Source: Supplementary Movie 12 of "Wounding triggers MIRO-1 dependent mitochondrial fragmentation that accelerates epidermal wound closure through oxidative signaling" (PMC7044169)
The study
The authors wound the skin (epidermis) of living young adult C. elegans with a laser or a needle, film the mitochondria, and test which genes and signals affect how they respond and how the wound closes.

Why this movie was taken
It is part of the tests of calcium signalling. Three labelled panels show separate animals: wild type (WT, top left), gtl-2 (top right) and mcu-1 (bottom left); the bottom right holds only the marker name and clock. gtl-2 mutants lack a TRPM channel needed for the normal rise of cytosolic calcium after wounding; mcu-1 mutants lack the channel for calcium uptake into mitochondria. The marker, Pcol-19-mito::dendra2, labels the mitochondrial matrix in the adult epidermis and is shown in grey; it does not report calcium. Wounding is probably by Micropoint UV laser on a spinning disk confocal, but this movie's own legend was not available. The clock runs from 00:00 to 02:08, read as min:s, about 2 s per frame. Scale bar probably 10 µm.

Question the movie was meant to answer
What happens to epidermal mitochondria after wounding, where and when, and does it differ between wild type, gtl-2 and mcu-1 animals?

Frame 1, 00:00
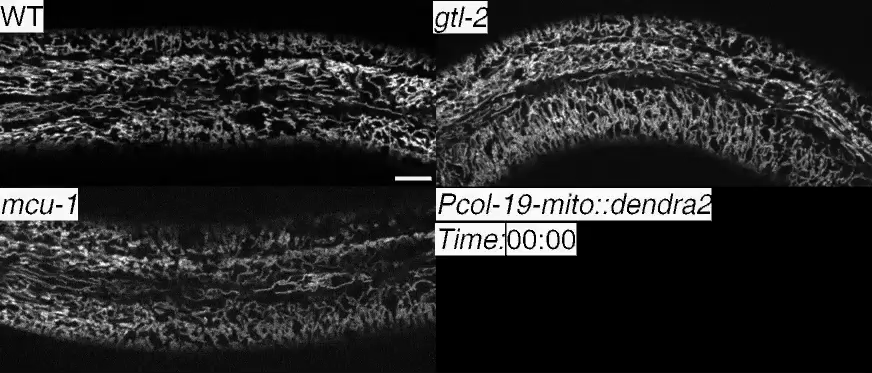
The tissue is the adult epidermis, which over most of the body is one giant syncytium, hyp7: a thin sheet of shared cytoplasm beneath the cuticle. Its mitochondria supply ATP, buffer calcium and produce reactive oxygen species, and in healthy cells fusion and fission balance to keep them tubular. Because the cytoplasm is continuous, a signal from one wound can spread through it without crossing cell borders. After wounding, calcium normally rises in the cytosol, which needs GTL-2, and can then enter the matrix through MCU-1. The two mutants therefore ask whether any mitochondrial response needs the cytosolic rise, matrix uptake, or both.

At this moment all three epidermises look unwounded, with no local gap or patch of broken mitochondria that I would call an injury. In wild type, long tubules run along the body axis, with a tighter mesh toward the flanks. The *gtl-2* animal has similar lengthwise tubules beside a broad region of branched, circumferentially oriented network, probably reflecting how the epidermis is organised over the body-wall muscle. The *mcu-1* network is also largely tubular, though dimmer and patchier, which may be expression or focus. So neither mutation has abolished the resting network, and each animal's own starting state is the best baseline.

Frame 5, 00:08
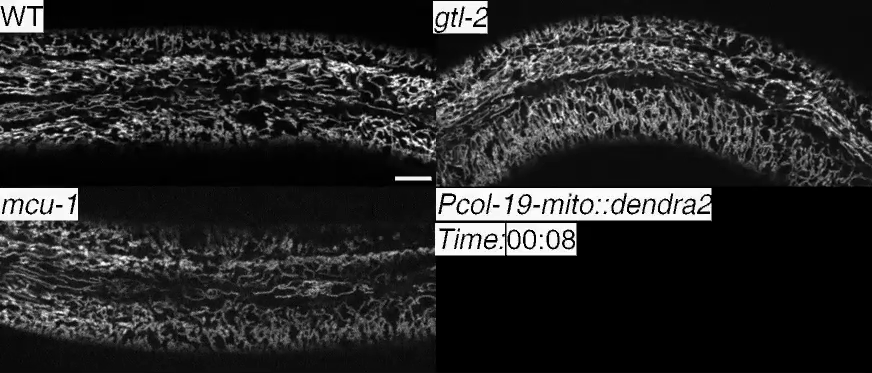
The three epidermises are still at rest, with no lasting gap, burst of fragments or spreading change that would mark a wound response. In wild type and *gtl-2*, the same tubules and branches persist over these 8 s. This gives a short baseline showing that spontaneous fission and fusion remodel little of the network on this timescale, so a rapid, widespread change later would stand out.

The *mcu-1* animal shifts after about 4 s: its lengthwise mitochondrial band tilts toward horizontal and the neighbouring mesh moves with it. Because the tissue moves together and its tubules keep their shapes, this is probably a small body-wall muscle contraction or a change of focal plane, rather than mitochondria travelling through the cytoplasm. Part of a looped tubule fades briefly and is back about 2 s later, too quick and complete for fragmentation and regrowth. The movement could be a reaction to the laser, but nothing here shows that the epidermis has been hit.

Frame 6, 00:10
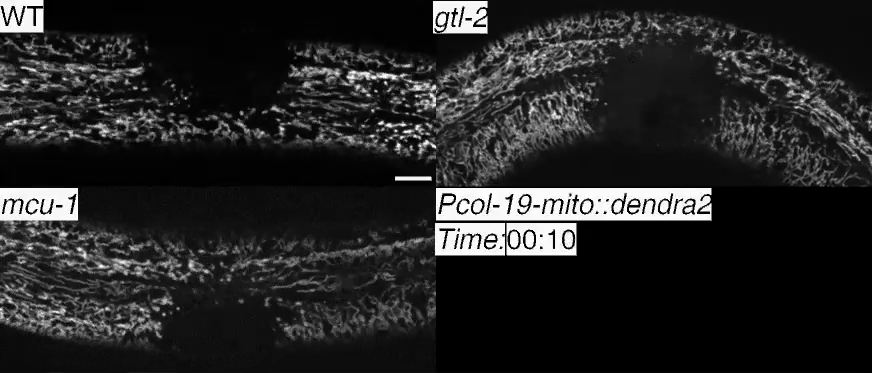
The laser has now injured all three epidermises: within one 2 s interval, a zone roughly 30-40 µm wide loses its mitochondrial network. It spans much of the visible epidermis in *gtl-2*, but takes one flank in wild type and *mcu-1*. In wild type the tissue also springs apart, each margin pulling back about 5 µm from the injury, so part of the gap is recoil, probably released tension or a muscle response. *gtl-2* moves only about 1 µm. Destroyed mitochondria, spilled matrix and defocus probably make up the rest, and UV could bleach or photoconvert Dendra2, so the dark area may exceed the true hole.

At the margins, mitochondria have broken into or rounded up as short pieces and dots where tubules stood before. This rim appears in both mutants, so the earliest local breakage needs neither GTL-2 nor MCU-1, though direct heat or mechanical damage could explain it. Farther away, *gtl-2* stays largely tubular, while wild type already looks more beaded and punctate well beyond its wound, especially on one side. A signal spreading through the syncytium could do that, but so could the sudden stretch, which this *gtl-2* animal did not undergo.

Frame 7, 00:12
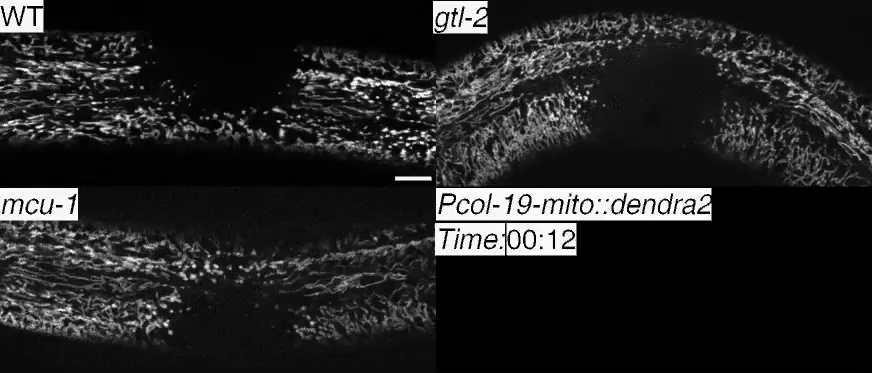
The injured epidermis is now breaking its mitochondria into separate pieces, and in wild type this reaches well beyond the wound margin. On the side that already looked beaded, mitochondria clumped or joined 2 s ago have resolved into discrete rods and dots, and strands nearer the wound along the lower flank have begun to break up too. Some long tubules lying closer to the hole remain intact, so the response is patchy rather than a simple gradient from the injury. Local differences in calcium, membrane tension or contact with fission machinery could explain that, but none is visible here.

In *mcu-1*, the rim response strengthens: mitochondria in the strip bordering the hole have rounded into bright dots, and the margins are more punctate, while lengthwise tubules farther out persist. Matrix calcium uptake through MCU-1 is therefore not needed for this rim breakage. In *gtl-2*, dots sharpen at the edge, but the network beyond stays tubular. The difference fits a need for cytosolic calcium in the distant response, though it is still early.

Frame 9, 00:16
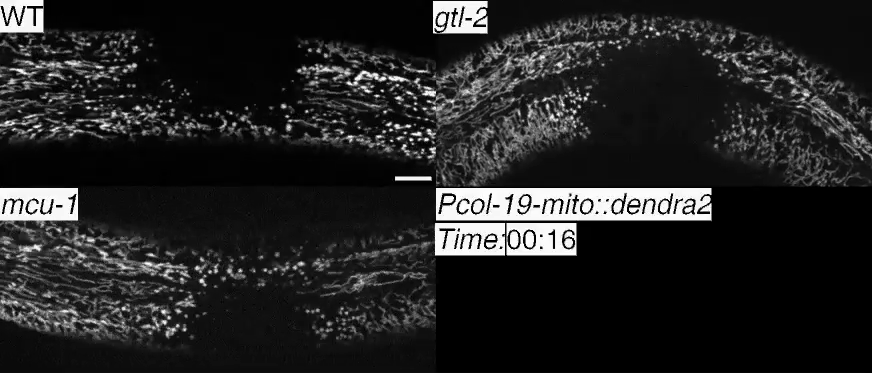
The injured epidermis is now turning broken mitochondria into separate round bodies, mostly by finishing what had already begun. In wild type, the strip bridging the wound's lower side changes from short, bent pieces to dots, and the distant beaded region resolves into more isolated dots and rods. Long tubules still run between these areas, so the response remains patchy.

In *mcu-1*, the bridging strip becomes almost entirely discrete spheres over these 4 s, and the flank rims follow. Smooth tubules survive close to the wound on one side, and the distant network stays tubular. The wound margins shift together, so this is body movement, not closure. In *gtl-2*, rounding is confined to a narrow rim.

In other work on this epidermis, wound-induced fragmentation does not need the fission protein DRP-1 (PMC9712903), so ordinary Drp1 scission is unlikely to be the main cutter. Osmotic or calcium-driven swelling, pearling and loss of cytoskeletal support remain possible. Because *mcu-1* also lacks the widespread distant response so far, its absence in *gtl-2* cannot yet be assigned specifically to cytosolic calcium.

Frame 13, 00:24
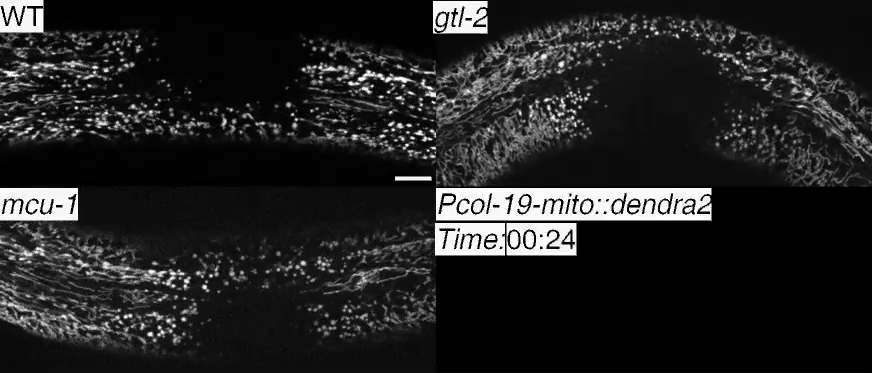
The injured epidermis keeps rounding up its mitochondria, and the affected zone now creeps outward from the wound. This is clearest in *mcu-1*: over 8 s, branched and beaded mitochondria along the lower flank become discrete spheres up to roughly 10 µm farther from the hole, and the ends of the neighbouring lengthwise bundle bead. Thin tubules between them survive, so flank mesh and lengthwise tubules may differ in sensitivity or attachment. Ongoing conversion after a brief injury argues against direct laser breakage as the whole explanation. A diffusing signal, progressive ion entry or delayed swelling could each produce it, and none requires MCU-1.

In *gtl-2*, the punctate rim also widens modestly along both flanks, so rounding can progress without GTL-2, although the network beyond remains tubular. Wild type changes more diffusely, with further beading toward the side that had stayed more tubular, while some long tubules persist. Wild type alone still shows the widespread distant response. None of the holes is visibly closing.

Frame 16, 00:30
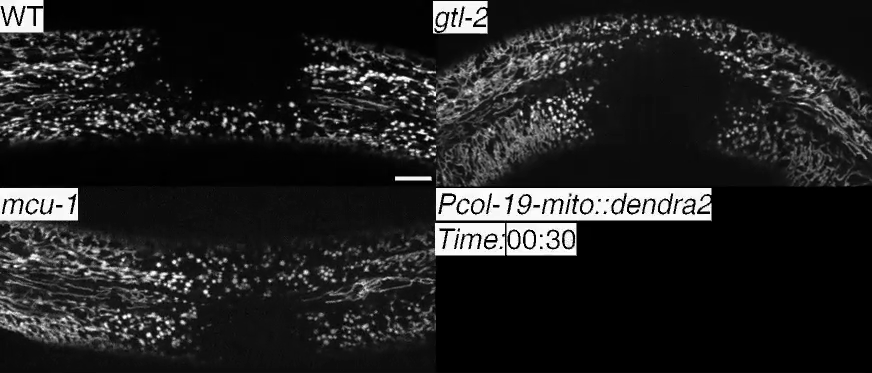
The injured *mcu-1* epidermis is still sending its fragmentation outward. Along the far lower flank, branched tubules that were intact at 00:24 break into short pieces and spheres, carrying the affected zone from roughly 20 to about 30 µm beyond the hole in 6 s. The mesh on the opposite flank also begins to bead. That is one or two micrometres per second, far slower than the response in wild type, which had reached a similar distance almost at once. A diffusing messenger or a slow regenerative one could travel at this pace. The lengthwise looped tubules beside these spheres stay smooth, so distance alone does not set sensitivity. The tissue also shifts a couple of micrometres, so some spheres on the upper margin may have moved into focus; this is not closure.

In wild type, the bridging strip rounds further into separate dots, while the distant mixture of rods, dots and surviving tubules changes little. In *gtl-2*, the rim spheres sharpen slightly and the outer network stays tubular. About 20 s after injury the three animals therefore differ in both reach and speed, with one animal per genotype and unequal wounds as the main caveats.

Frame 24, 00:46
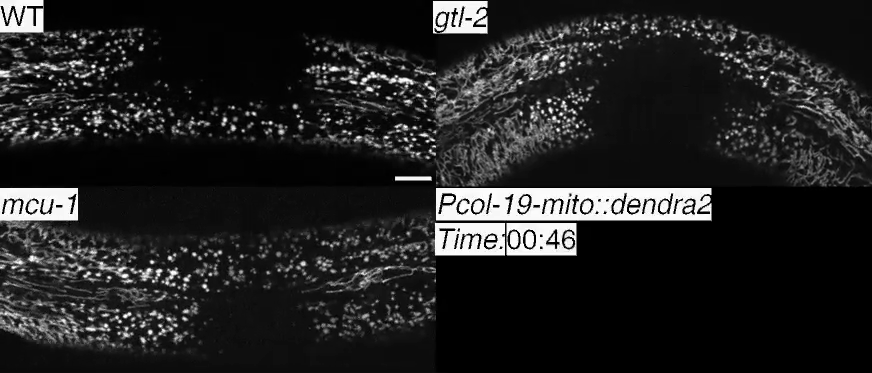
The *mcu-1* epidermis completes its spread over these 16 s: on the far lower flank nearly all remaining branched tubules become discrete spheres, so the punctate zone now reaches more than 30 µm beyond the hole. Across the wound, the other flanks bead too. A looped tubule bundle at the wound edge survives intact beside spheres, so proximity alone does not decide a mitochondrion's fate. Right beside the hole, some spheres that were cleanly round at 00:30 now look elongated or joined in short chains, perhaps through deformation or renewed contact. The tissue around the hole shifts down and then up as a unit, probably body movement.

The wild-type epidermis is still slowly rounding up mitochondria that had already broken. Short rods on the flank beside the bridging strip become more discrete dots, while a few long tubules persist. The fast phase took only seconds, so this slower one may be severed pieces relaxing or swelling into spheres, with some further scission.

In *gtl-2*, more of the rim rounds up along one flank, but the network beyond it stays tubular, so its response remains near the wound. None of the holes is clearly closing.

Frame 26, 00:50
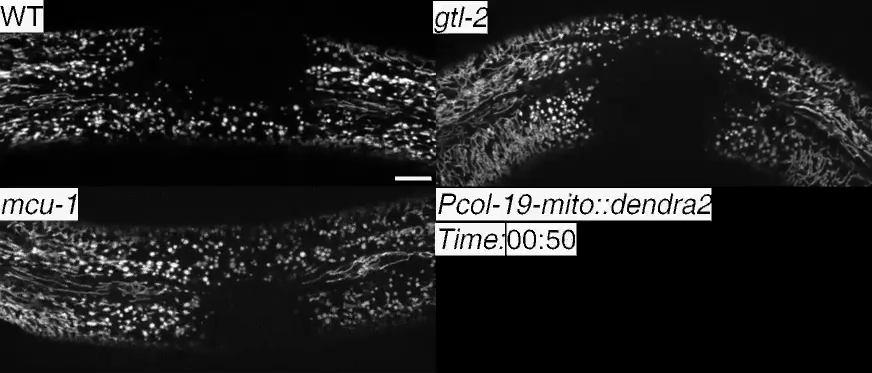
The *mcu-1* epidermis is still rounding up mitochondria, now on the flank opposite its wound: a branched mesh there looks like separate spheres 4 s later. The body bends and this flank shifts by a micrometre or two, so some spheres may have rolled into focus, although the lengthwise tubules beside them keep their shapes. Wild type and *gtl-2* change little. In wild type the dots, rods and surviving tubules keep their arrangement, and in *gtl-2* the border between punctate rim and tubular network stays put.

The pattern suggests why some tubules near the wound survive. In *mcu-1*, a narrow lengthwise band of intact tubules runs between two populations of spheres and roughly lines up across the injured region; wild type also keeps long tubules in a central band on both sides. This could be the seam, a separate lengthwise syncytium that probably also expresses *col-19*, or a specialised lateral strip of hyp7. A cell border would shield it better than distance, but no membrane marker tests this.

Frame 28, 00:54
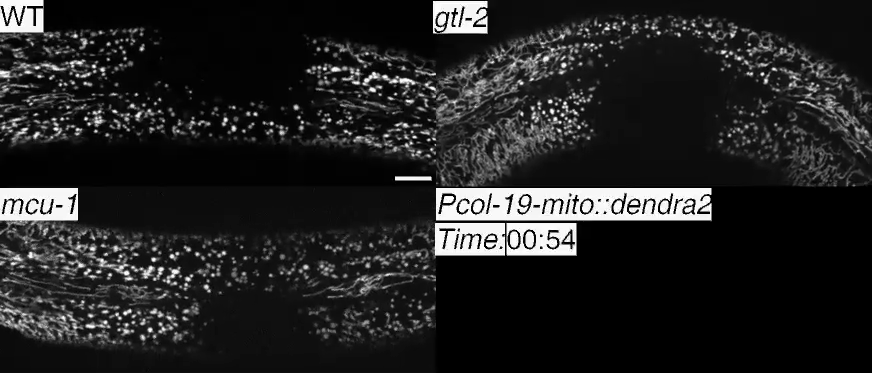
The three epidermises change little in these 4 s. In *mcu-1*, the flank opposite the wound settles back most of the way after its small shift, yet its newly separate spheres remain, which favours real rounding there over a passing change of focus. In wild type, the dots and surviving tubules hold their places, and in *gtl-2* the punctate rim still meets intact network at nearly the same border.

The *mcu-1* animal straightens on the far side of its wound within the first 2 s, then nearly stops, so its body-wall muscle is probably still working. The epidermis is carried along as a sheet: clustered spheres keep their spacing and the looped tubule bundle keeps its shape. The rounded mitochondria are therefore not drifting freely or streaming toward the hole; residual cytoskeleton, crowding or the thinness of the cytoplasm could hold them. Surviving tubules also tolerate this bend without visibly breaking, so a brief, gentle deformation is not enough to fragment them. That does not exclude the much larger mechanical shock of wounding as a trigger.

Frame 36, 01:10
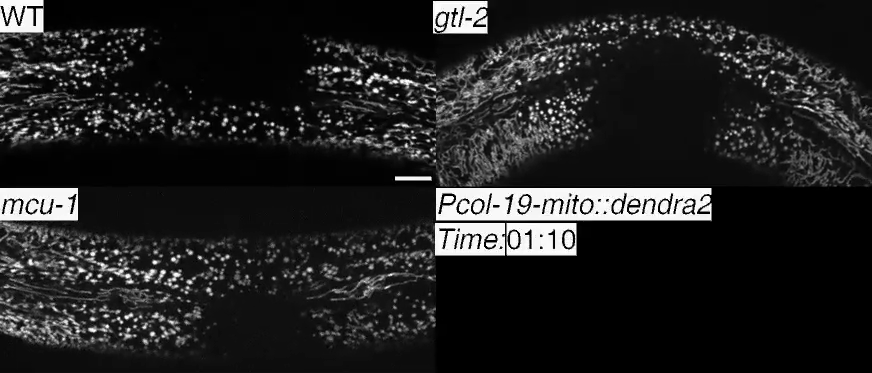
The wild-type epidermis begins to reverse part of its distant response. On the lower flank 20-35 µm from the wound, a few neighbouring dots and short pieces draw out and link into longer rods over these 16 s, while spheres nearer the wound stay round. This could be early re-fusion, or pearls that never fully separated relaxing back into a tubule; a roll of the curved flank is a weaker alternative because adjacent dots stay sharp. In other work, wound-induced fragmentation in this epidermis is reversible (PMC7855202).

*mcu-1* instead keeps breaking short rods into spheres on its outer flanks, a slow tail of its late spread. In *gtl-2*, a few more mitochondria round up at the rim, but the border moves only a few micrometres and the outer network stays tubular. About a minute after wounding, its response therefore looks limited in range rather than merely delayed, though its different wound remains a caveat.

The *mcu-1* body bends one way and back by 4-5 µm, probably through muscle activity. The looped tubules keep their form, and the dark zone travels with them, so it belongs to the tissue. That still does not separate lost mitochondria from bleached ones.

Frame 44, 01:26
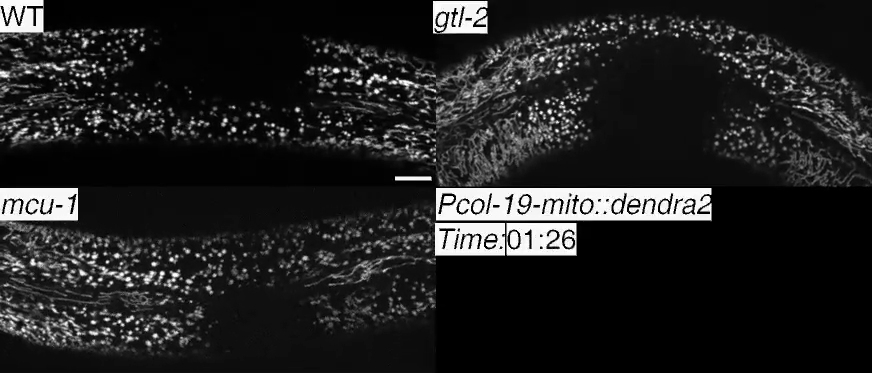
The distant wild-type mitochondria continue to lengthen: on the far lower flank, dots and short bars lie in longer, wavy rods than 16 s ago, while the bridging strip stays punctate. Mitochondria far from the wound may therefore recover fusion, or relax from a pearled state, while those close to it cannot.

In *mcu-1*, the opposite process dominates across the wound, where the flank mesh keeps turning into separate spheres. Beside the hole on the lower flank, its first-formed spheres lose their crisp outlines and dim into irregular, joined-looking pieces. They may be collapsing, losing matrix or reconnecting; a local drop out of focus could contribute, although the looped tubules just beside them stay sharp. Elsewhere the rounded mitochondria remain bright and sharply bounded more than a minute after injury, so most have kept their matrix protein. That favours severed or swollen but intact organelles over lysing ones, although retained Dendra2 does not show that they are still polarised or making ATP. The *mcu-1* body rises, settles back and rises again in the last few seconds, probably through muscle activity, carrying the dark zone with it.

*gtl-2* adds only a little beading near its narrow rim.

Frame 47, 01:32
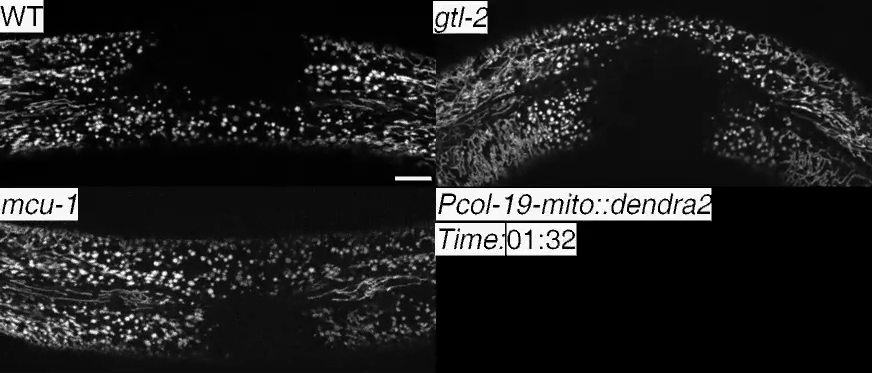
The injured epidermis changes little in mitochondrial shape over these 6 s. Wild type keeps its dots near the wound, its longer rods farther out and its surviving tubules, and *gtl-2* still switches from spheres to intact network roughly 15-20 µm from its hole.

The *mcu-1* body relaxes from its last bend: the far side of the wound swings back by 4-5 µm, mostly within 4 s, then nearly stops. Wild type also flexes, in the last 2 s, one side of its wound dropping by nearly 2 µm. Both movements are probably muscle activity, so the wild-type animal's body wall still works too. In *mcu-1* the looped tubules return with their shapes intact.

On that side's lower flank in *mcu-1*, mitochondria beside the hole are irregular, joined-looking pieces, while discrete spheres lie farther away, and this pattern survives the movement. The pieces beside the hole were clean spheres at 00:16-00:30, so they rounded first and lost that form afterwards. Mitochondria nearest the injury may be collapsing or partly reconnecting, but lying slightly out of focus could also make them look irregular.

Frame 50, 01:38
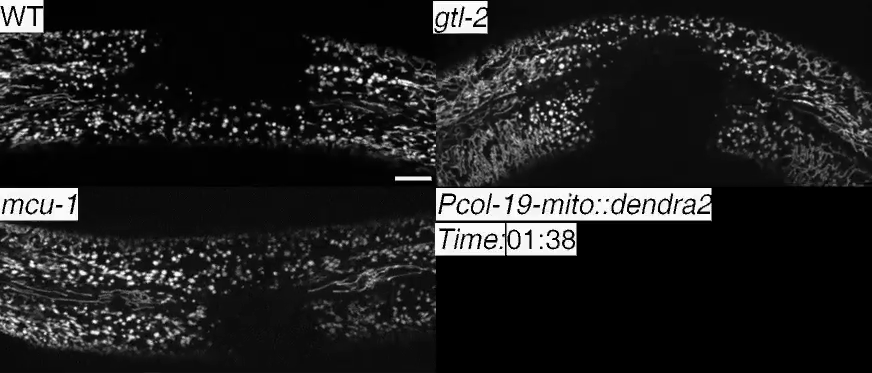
The injured epidermis keeps its regional pattern for another 6 s: in wild type the far lower flank now holds some of its longest rods since injury while the strip near the wound stays punctate, *gtl-2* keeps its rim, and no wound margin advances. In other studies of this epidermis, actin-driven closure takes tens of minutes or longer, so open margins about 90 s after injury say little about whether either mutation affects repair.

Wild type straightens from its small bend within the first 2 s. The *mcu-1* body dips slightly within 2 s, then rises a micrometre or two past its starting position, probably through muscle activity. The looped tubules and nearby spheres move together. Some of these tubules appear to end at the wound margin, yet their tips stay thin instead of beading or retracting. Being next to the injury, or possibly cut by it, is therefore not enough to make a tubule round up. That fits anchoring or a separate compartment such as the seam, though the tips may simply continue out of focus.

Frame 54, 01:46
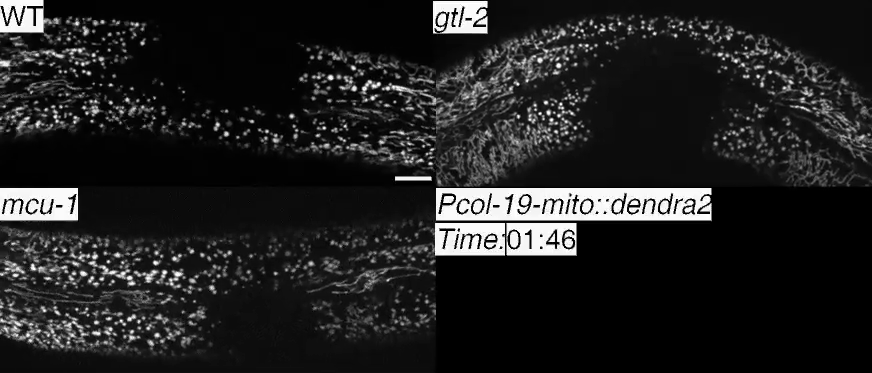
The wild-type animal now makes its largest bend since its injury. After about 6 s of near stillness, one side of the wound swings up by about 3 µm and the other down by nearly 2 µm within the last 2 s, tilting the bridging strip between them. That speed fits a body-wall muscle contraction, as in its smaller flex at 01:32, so the flexing seen in *mcu-1* need not reflect its genotype. The hole's margins tilt with the animal rather than closing in.

The bend tests the wild-type epidermis's fragments: recognisable clusters of spheres and the long tubule bundle beside them move together, and the bundle does not visibly break. The rounded mitochondria are therefore still held in place here too. The strip looks thinner along its outer edge, probably because the body rolled or some spheres left focus, not because mitochondria were lost.

In *mcu-1*, the upper margin looks more dotted after a slight shift, most likely from focus. In *gtl-2*, the border between rim and network is unchanged.

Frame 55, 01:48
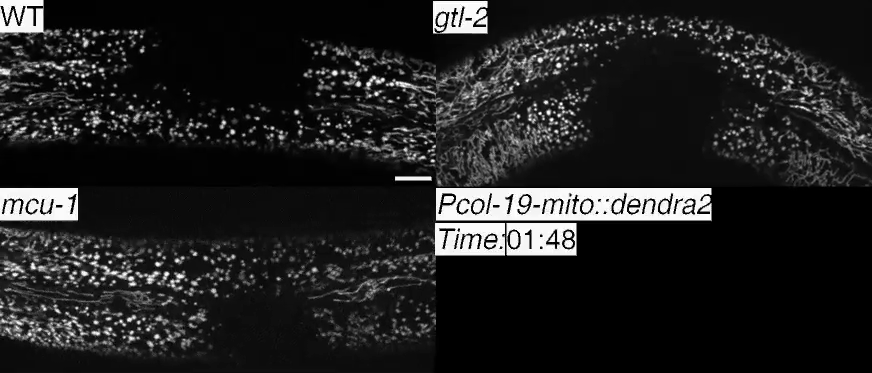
The wild-type animal relaxes from its bend within 2 s: tissue on one side of the wound drops back by about 3 µm while the bridging strip rises on the other, so the strip lies nearly level again. Such a quick reversal fits a brief body-wall muscle contraction. Spheres reappear along the strip's outer edge as it thickens, which supports roll or focus, not loss, as the cause of its earlier thinning. The tubule bundle returns unbroken, and its neighbouring sphere clusters keep their arrangement.

A few small, isolated mitochondria just inside the wild-type dark zone travel with the margin and keep their spacing. Some cytoplasm or matrix probably still holds them there, so that part of the zone may not be an empty hole, although they could be stuck to the cuticle.

In *gtl-2*, the border between rim and network is unchanged, and *mcu-1* shows only a slight shift. No re-fusion or closure is evident.

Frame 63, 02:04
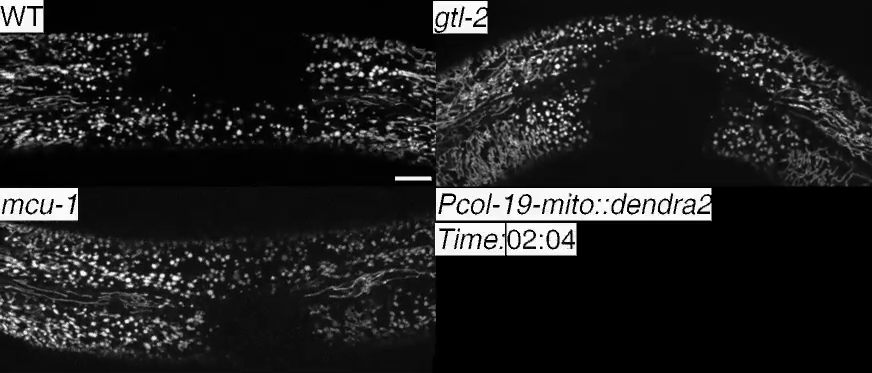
The injured epidermis keeps its pattern to nearly two minutes after wounding, with no closure. The *gtl-2* border between rounded rim and intact network is still in place. *mcu-1* bends within the first 2 s, carrying its outer regions up by a few micrometres, then partly relaxes. Wild type makes several small back-and-forth flexes of up to about 2 µm, the strongest in the last 2 s, again probably through body-wall muscle, and the strip's outer edge dims as it did in the earlier bend. Its distant rods and nearby spheres survive these flexes with their shapes intact.

Wild type shows how some spheres formed: on one side of the wound, a curved row of spheres sits at the end of a bright rod and keeps its alignment throughout. At 00:12 this was a continuous bright band, and it has beaded in place since then. The spheres could be fully severed, by a route that in other work does not need DRP-1 (PMC9712903), or be pearls still joined by necks too thin to resolve. Matrix signal cannot separate these; photoconverting one sphere and watching whether Dendra2 spreads would.

